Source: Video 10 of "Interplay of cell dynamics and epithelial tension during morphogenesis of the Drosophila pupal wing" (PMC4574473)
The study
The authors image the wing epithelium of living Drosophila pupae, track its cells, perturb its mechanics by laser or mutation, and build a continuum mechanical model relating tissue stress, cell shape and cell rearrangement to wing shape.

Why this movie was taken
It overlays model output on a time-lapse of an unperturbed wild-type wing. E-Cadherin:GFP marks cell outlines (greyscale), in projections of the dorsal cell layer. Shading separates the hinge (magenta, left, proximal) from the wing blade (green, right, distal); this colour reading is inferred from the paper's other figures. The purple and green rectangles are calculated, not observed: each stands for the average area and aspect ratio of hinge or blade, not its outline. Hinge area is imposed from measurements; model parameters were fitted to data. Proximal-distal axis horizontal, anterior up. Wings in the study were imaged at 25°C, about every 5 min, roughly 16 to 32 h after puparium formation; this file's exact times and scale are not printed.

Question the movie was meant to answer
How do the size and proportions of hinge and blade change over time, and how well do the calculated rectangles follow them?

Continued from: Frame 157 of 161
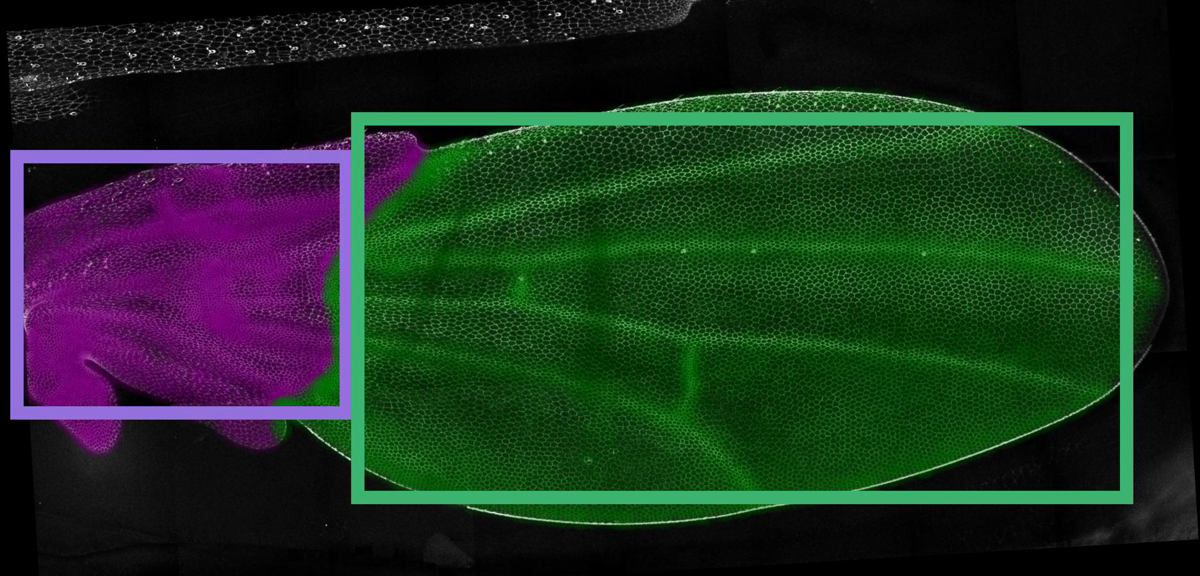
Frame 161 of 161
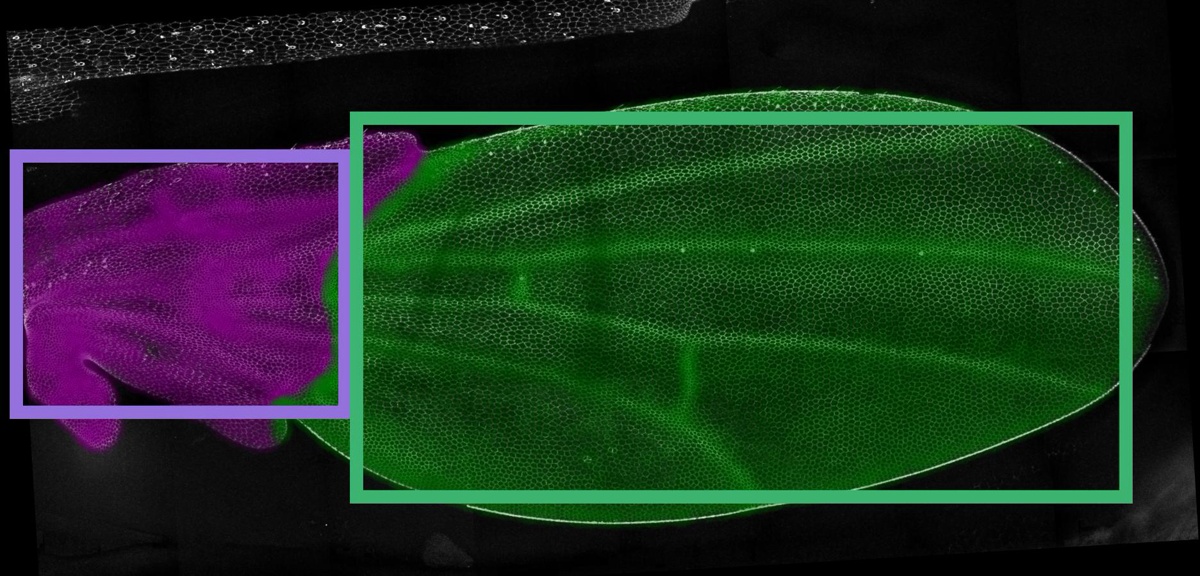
The wing is now close to a steady shape: over these last four frames, hinge and blade hold their proportions. The imposed hinge area changes by no more than about half a percent and the blade's calculated aspect ratio stays near 2.03. The sensilla shift proximally by barely a measurable amount, so neither further stretch nor recoil can be resolved.

In the posterior hinge, a small patch beside the notch looks duller than its surroundings, but it has come and gone in earlier frames, so it shows no new event. Apices around it are narrow and their junctions streaked, probably because this compacted epithelium curves steeply out of the projected layer; if so, projected area slightly overstates apical constriction there.

Over the whole movie, the calculated blade goes from about 1.4 to 2.0 times as long as wide while imposed hinge area falls to just under half. Beneath that smooth change, cells first stretched along the blade and then mostly relaxed, except beside the hinge. The real margins narrow too, but less than the rectangle at first. Because parameters were fitted, the match shows the mechanism is sufficient rather than proven, and average rectangles cannot capture the distal-to-proximal shift in stretch.

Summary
The wing blade is reshaped largely by forces from outside it. From other work, hinge cells constrict and pull on the blade while Dumpy anchors its margin to the cuticle. The frames fit that picture: the hinge shrinks and its boundary moves proximally while the tip stays almost still. Constriction itself and Dumpy are inferred here, but in the study's companion dumpy-mutant movie the hinge rectangle shrinks as much while the distal edge retracts and the blade does not elongate.

Assuming 5 minutes per frame, imposed hinge area falls by about a quarter in 2.5 h (frame 31), over 40% by 6.3 h (frame 77) and about half by 9.7 h (frame 117), then nearly stops by 13.3 h (frame 161). The calculated blade aspect ratio rises from 1.4 to 1.6, 1.9, 2.0 and 2.03 at nearly constant area.

Two cell responses underlie that one smooth curve. Until about 5 h, blade cells stretch proximal-distally (anteriorly from about 1.4 to 1.9 times as long as wide), divisions raise cell number, and the few exchanges that can be followed distally oppose extension. Then divisions end, most blade cells relax, and distal exchanges turn to favour extension, so the blade keeps its length without stretched cells. Published tracking shows the same reversal (PMC10843330).

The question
The movie answers the first part clearly: the hinge loses just over half its imposed area, its aspect ratio rising modestly from about 1.1 to 1.3, while the blade becomes about 45% more elongated at nearly constant area.

Agreement is good but partial. From frame 31 to 161, the visible blade and its rectangle both narrow by about 9%. Between frames 1 and 31 the rectangle narrows by about 9%, the visible blade by only 3–5%. The outline's own aspect ratio also goes from about 1.4 to 2.0, running roughly 3–6% behind the rectangle mid-movie. The margin may curve out of the projection, and rectangles represent averages. Hinge area is imposed and parameters were fitted, so agreement is not an independent test.

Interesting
1. Stretch and cell shape both travel proximally. The outer L3 sensilla separate by about 30% up to frame 77, then barely; the sensillum near the anterior crossvein separates from its neighbour by about 25% afterwards. Distal cells relax from about frame 60, cells beside the hinge lengthen until about frame 107 and relax little. Earlier distal and later proximal shear is known (PMC10843330); its cause is not shown here. Regional laser cuts with cell tracking at both stages would test whether tension or tissue properties set the order.

2. The hinge–blade boundary reverses its curve. Mid-wing it moves proximally more than twice as far as at the anterior margin (frames 1 to 161). Anterior anchorage could resist the pull, but in the companion dumpy mutant the anterior hinge also ends up furthest distal, so Dumpy tethering seems unnecessary and uneven contraction more likely. Mapping hinge contraction cell by cell, or blocking it locally, would test this.

3. The posterior hinge notch deepens into a lobe, and narrow, streaked apices beside it suggest steep curvature. The compacted epithelium may fold, so projected area could overstate constriction. Confidence is low. Optical cross-sections and three-dimensional apical areas would settle it.

